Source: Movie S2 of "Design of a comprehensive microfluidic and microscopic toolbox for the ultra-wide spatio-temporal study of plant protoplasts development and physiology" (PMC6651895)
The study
The authors build a microfluidic chip with U-shaped traps that hold protoplasts (plant cells whose wall has been removed by enzymes) of the moss Physcomitrella patens in a gentle flow of medium, plus a low-cost microscope, to follow the same cells over long periods.

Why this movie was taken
It is part of a test of whether the early period after isolation can be imaged on the chip. The matching figure shows one trap holding four protoplasts of a line carrying H2B-mRFP and GFP-tubulin; the movie appears to be from the same experiment. Only one channel is shown, in greyscale: calcofluor-white, a non-specific dye that binds strongly to structures containing cellulose. The chip was incubated overnight with dye under flow before imaging. Each frame is a maximum projection of confocal images. The printed clock runs from 0 to 840 min over 43 frames, about 20 min apart; how long after isolation 0 min falls is not stated. Scale bar 40 µm.

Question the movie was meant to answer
What does the calcofluor signal on each protoplast look like over time, in brightness and in distribution?

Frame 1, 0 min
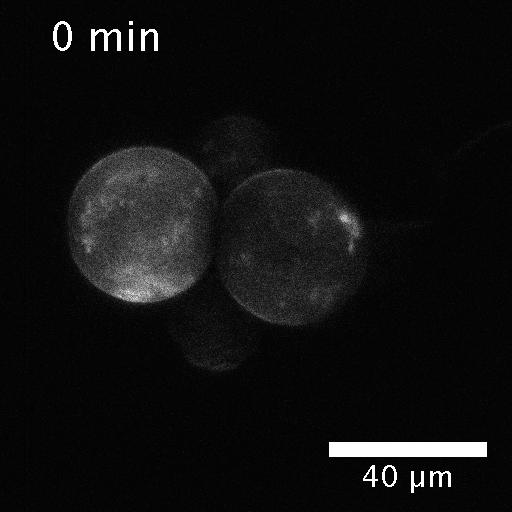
These are moss protoplasts, leaf or filament cells stripped of their walls by enzymes and held together in a trap. Without a wall to shape it, the cell rounds up, and only osmotic balance with the medium keeps it from bursting. In plants generally, a protoplast rebuilds its wall from the plasma membrane: cellulose synthase complexes there spin out glucan chains that bundle into microfibrils, while Golgi vesicles deliver matrix polysaccharides. In Physcomitrella, a regenerated protoplast can then polarise, divide and grow a filament. Calcofluor reports cellulose-containing material, though not exclusively, so the movie asks how much accumulates on each cell, and where.

At the start, the two large protoplasts are still spheres about 38 µm across, with no outgrowth or division, yet both already carry stainable material. A thin, weak rim follows much of each surface, probably early wall. The amount differs: one cell is brighter overall, with diffuse patches and a broad cap on one side, while its neighbour is dim except for a compact deposit on the side away from its partner. These patches could be local synthesis, or wall remnants that survived digestion. The other two cells are barely stained, either because they have little wall or because they lie partly outside the imaged depth.

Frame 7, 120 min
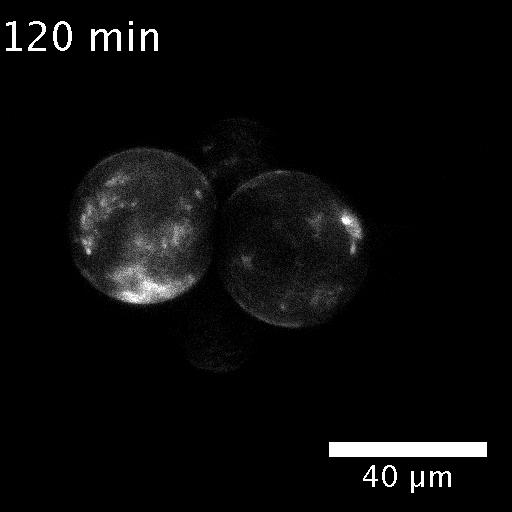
The protoplasts first lose diffuse calcofluor signal and then show their cellulose-containing material as discrete patches, while keeping their round shape and size. Over the first 80 min the map of deposits holds but every cell dims, together with the medium around it; even the neighbour's compact deposit falls by about a fifth. From 100 min the patches and cap on the more heavily stained cell rise past their starting brightness, and so does that compact deposit, while the diffuse signal between patches keeps falling, to roughly 60% of its first value by 120 min. A few spots stand out on the upper, fainter cell, mainly because its surroundings darken.

The dimming could be loosely bound dye leaving the cells and medium, or a change in detection. The later rise is different because patches brighten while the spaces between them fade, which a uniform change in gain would not give. The main patches intensify where they already were, as expected if they are anchored in a wall layer. Cellulose synthases may be adding microfibrils there, but wall remnants taking up dye, or sharper focus, would look similar. The thin rims persist without clearly thickening, giving no evidence of a uniform new wall.

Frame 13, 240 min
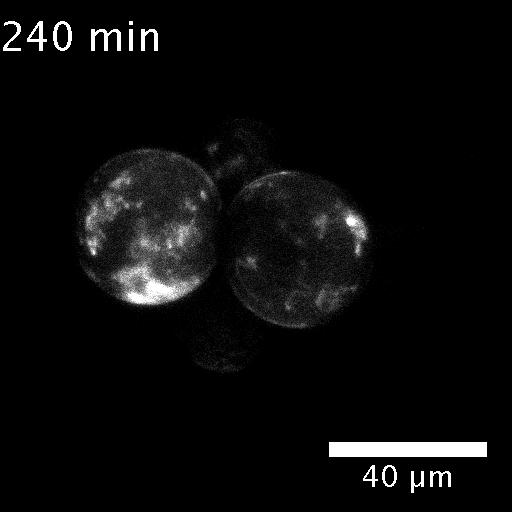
The protoplasts keep enriching the same surface sites with cellulose-containing material instead of laying down an even coat. On the more heavily stained cell, the cap and the flank patches pause or dip slightly until about 160 min, then brighten steadily while keeping their arrangement, and a dim hollow in the cap becomes more sharply outlined. The neighbour's compact deposit follows the same course, and its weaker patches become clearer, with faint curved strands near some of them. Spots on the upper cell also stand out more.

The areas between patches end slightly dimmer than they began, and the lowest cell barely changes, so a uniform rise in detection is a less likely explanation than before. Local synthesis is plausible: in Arabidopsis protoplasts, new cellulose stained with calcofluor forms a network of threads that spreads over the surface from 12 to 36 h (PMC6508514). Continued dye binding to leftover wall would also preserve this map. The rims remain thin, and both large cells stay round and about the same size, with no visible outgrowth.

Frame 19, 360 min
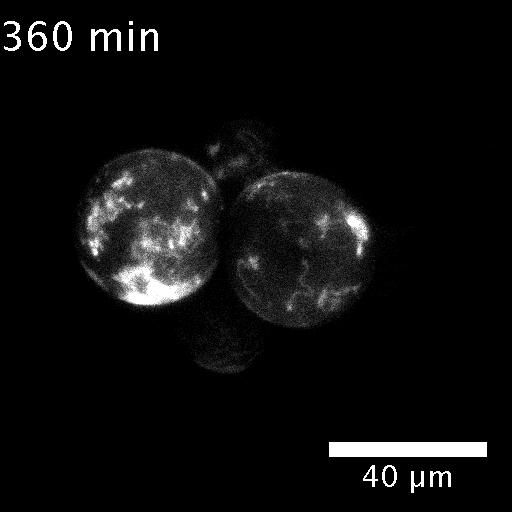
Cellulose-containing material keeps building up at the established sites, and on the less stained cell it now forms a sparse network as well as isolated patches. There, thin curved strands that were barely visible at 240 min sharpen gradually, tracing lines across its lower surface and beside the patch facing its partner, and a faint arc appears between its outer flank spot and the compact deposit. Strands like these probably represent bundled microfibrils or folds in a thin wall layer; they are far thicker than single microfibrils, and the dye cannot tell new cellulose from old.

The heavily stained cell strengthens its cap and flank patches without rearranging them, and the hollow in the cap persists, so the material seems held in place on the surface. The spaces between patches also brighten by about a quarter, and the lowest cell, still very faint, nearly doubles its signal and gains a clearer edge, so part of the rise is shared by all cells. In the companion histone and tubulin movie, which appears to show the same trap and fits this clock through the cells' shared drift, the less stained cell still has one rounded nucleus at 360 min. Neither large cell swells or forms an outgrowth.

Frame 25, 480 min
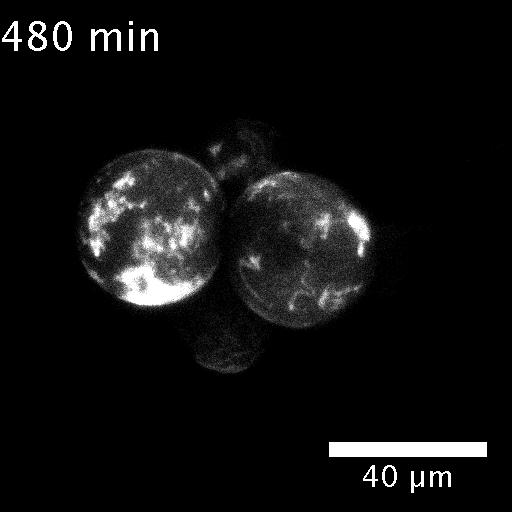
The less stained protoplast divides its nucleus during this interval, and a new band of calcofluor-stained material appears across it where the daughter nuclei separate. In the companion histone and tubulin movie, matched to this clock by shared drift, its chromosomes line up on a spindle at about 400 min. By 420 min there are two nuclei with a phragmoplast, the microtubule array that builds the cell plate, between them; it then widens and its edges sweep toward the partner. Mid-cell calcofluor, level until 400 min, begins to rise at 420 min at that place and gains about 80% by 480 min. By then a weak, bowed band runs across most of the cell, opening toward the partner.

This is probably the new division wall seen obliquely. In moss protoplasts callose marks the cell plate (PMC4781868), and calcofluor can also pick up callose (PMC6508514), so the band need not be cellulose alone. A shared gain cannot explain it, because diffuse signal on the heavily stained cell barely rises over the same 80 min. The arc near the top also brightens, while the shoulder facing the partner stays dark.

The heavily stained cell strengthens its cap and flank patches in place; its cap is near saturation. Its nucleus is not followed. Faint streaks show more clearly on the lowest cell. Neither large cell forms an outgrowth.

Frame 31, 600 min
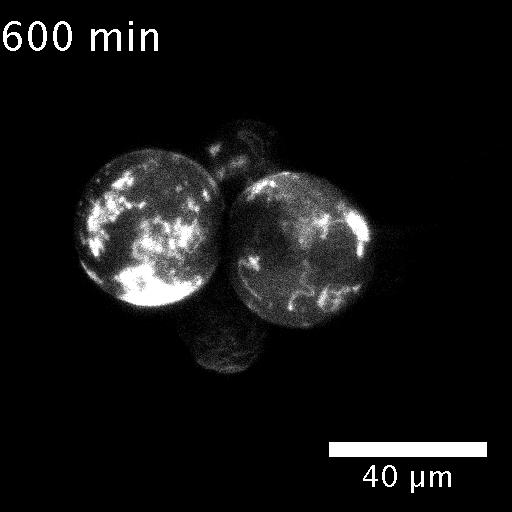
The less stained protoplast completes the microtubule phase of its division, while the bowed band across it keeps gaining calcofluor signal. In the drift-matched companion movie, remnants of the phragmoplast lie near the partner-facing side until about 520 min and fade by 560 min, and the two daughter nuclei settle side by side over the band. Mid-cell calcofluor reaches about three times its pre-division level by 600 min, forming the hazy patch beside the older flank spot and continuing the band above and below it. This fits a young division wall thickening as cellulose and other glucans are added. The projection cannot show whether the wall has joined the outer wall all round, and some haze could be dye inside the cell.

Around the band, the upper half keeps filling in and the lower half gains a weak grey layer between its strands, which brighten in place. The shoulder facing the partner stays sparse, on the hollow side of the band.

The heavily stained cell also brightens slightly between its patches, whose arrangement holds; its cap is too saturated to judge. Both small cells become clearer, the lowest with a more complete outline. Neither large cell forms an outgrowth, so here division comes before any visible tip growth.

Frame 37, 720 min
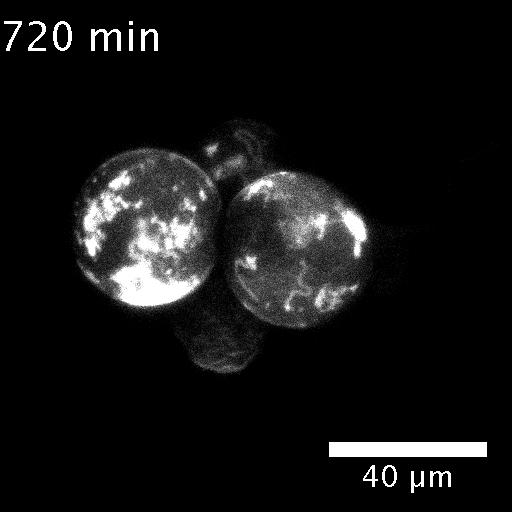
The protoplasts continue to thicken the material they already have, slowly and without opening new territory. On the less stained cell, the bowed band left where its nucleus divided keeps brightening, by about a fifth at mid-cell, and remains the part of the cell that has gained most since before division. It stays in place, as expected for a division wall that is maturing rather than for dye drifting in the cytoplasm. The lower half gains a more even grey layer around strands that keep their shape. The shoulder facing the partner remains the least covered; contact might restrict deposition or dye access there, or that part of the surface may simply have received little wall, and the movie cannot separate these.

The heavily stained cell brightens a little more between its mid-cell patches and the cap, where small spots now stand out. The hollow in the cap shrinks further, but saturation prevents reading this as filling. The two smaller cells, still faint, brighten by about a quarter, and the fine streaks on the lowest cell sharpen.

The less stained cell is slightly flattened beside its compact deposit, as it has been from the start. The shape does not change, so it is not evidence of polarised growth, and neither large cell forms an outgrowth.

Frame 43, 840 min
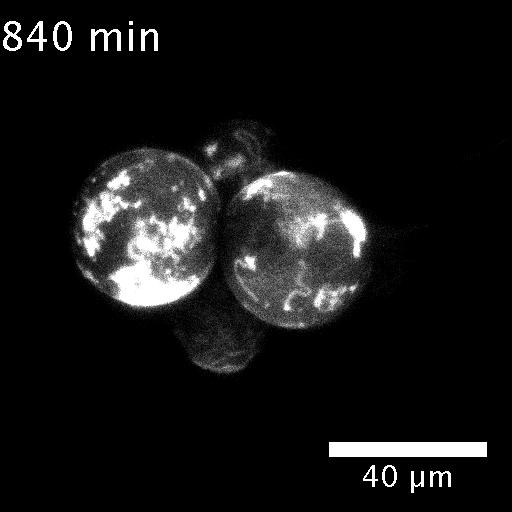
The protoplasts end the movie still adding cellulose-containing material to the same places, in small, gradual steps. On the less stained cell, the bowed band across the middle, the upper half and the layer between the lower strands each gain about a sixth to a fifth, and the looped patch on its lower flank brightens while the nearby strands keep their shape. On the heavily stained cell, the mid-cell patches brighten slightly and the gaps among them narrow; the cap's hollow almost vanishes into saturation. The two smaller cells, though faint, rise by a similar fraction. The shoulder facing the partner stays sparsely covered.

Over 14 h, patches marked early brighten in place on both large cells, which suggests material held in a surface layer, probably a wall rebuilt around local deposits. Dye uptake by old remnants remains possible, especially at the brightest patches. The less stained cell adds a second pattern, a band that arose as its nucleus divided and has kept strengthening, best explained as its new division wall. Neither large cell visibly enlarges or forms an outgrowth, so wall build-up, and one division, precede visible tip growth.

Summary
Moss protoplasts have lost their walls, and in plants generally they rebuild them at the plasma membrane, where synthases make cellulose and secretion adds matrix. Calcofluor follows the cellulose-containing material. At 0 min both large protoplasts were round and already carried a thin rim and a few deposits. All cells dimmed for 80 min without changing their map. From 100 to 360 min, apart from a brief pause near 160 min, established patches brightened in place, and thin curved strands sharpened on the less stained cell. That cell then divided its nucleus: the companion histone and tubulin movie, which appears to show the same trap and fits this clock by shared drift, shows a spindle at about 400 min, and two nuclei with a phragmoplast by 420 min. From 420 min a bowed calcofluor band appeared at that site, crossed most of the cell by 480 min and strengthened until 840 min. It is probably the new division wall seen obliquely. The heavily stained cell kept its patch map while its cap saturated. The two small cells stayed faint but brightened steadily, with spots and arcs on the upper one and fine streaks on the lowest. The surface changes fit a wall growing around anchored deposits, although dye uptake by old remnants could contribute. Neither large cell visibly enlarged or formed an outgrowth.

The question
After the early dimming, calcofluor signal rises on all four protoplasts but stays uneven. On the heavily stained cell it concentrates in a cap and patches (0, 240 and 480 min). On its neighbour it forms a compact deposit, spots and strands, then a band across the cell and a partial veil (480, 600 and 840 min). No cell gains a visibly uniform coat. The movie answers clearly for distribution and for the direction of change. It answers only partly for amount, because the cap saturates, projection merges depths, and the early dimming includes the background. It cannot separate new cellulose from old, or cellulose from callose in the band.

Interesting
1. The less stained cell's band begins as its daughter nuclei separate and lies where the phragmoplast forms, while the other cell's diffuse signal is nearly flat. A new division wall is the likely reading; surface wall above the division site, or dye inside the cell, is less likely. Confidence is fairly high for the timing and moderate for the identity. Rotated three-dimensional views, with a callose-specific dye, would test it.

2. On the same cell, curved strands and a loop keep their shape from about 360 to 840 min. They may be bundled microfibrils or wall folds. Persistence is clear, identity uncertain. Imaging GFP-tubulin with calcofluor at the cell surface would show whether microtubules match them; a cellulose-synthesis inhibitor would test whether they depend on new synthesis.

3. That cell's shoulder facing its partner is sparsely covered before division and remains so afterwards, on the hollow side of the band. Contact might limit deposition or dye access, but natural patchiness is equally possible, so confidence is low. Comparing paired and isolated protoplasts, and staining after separating pairs, would distinguish these.

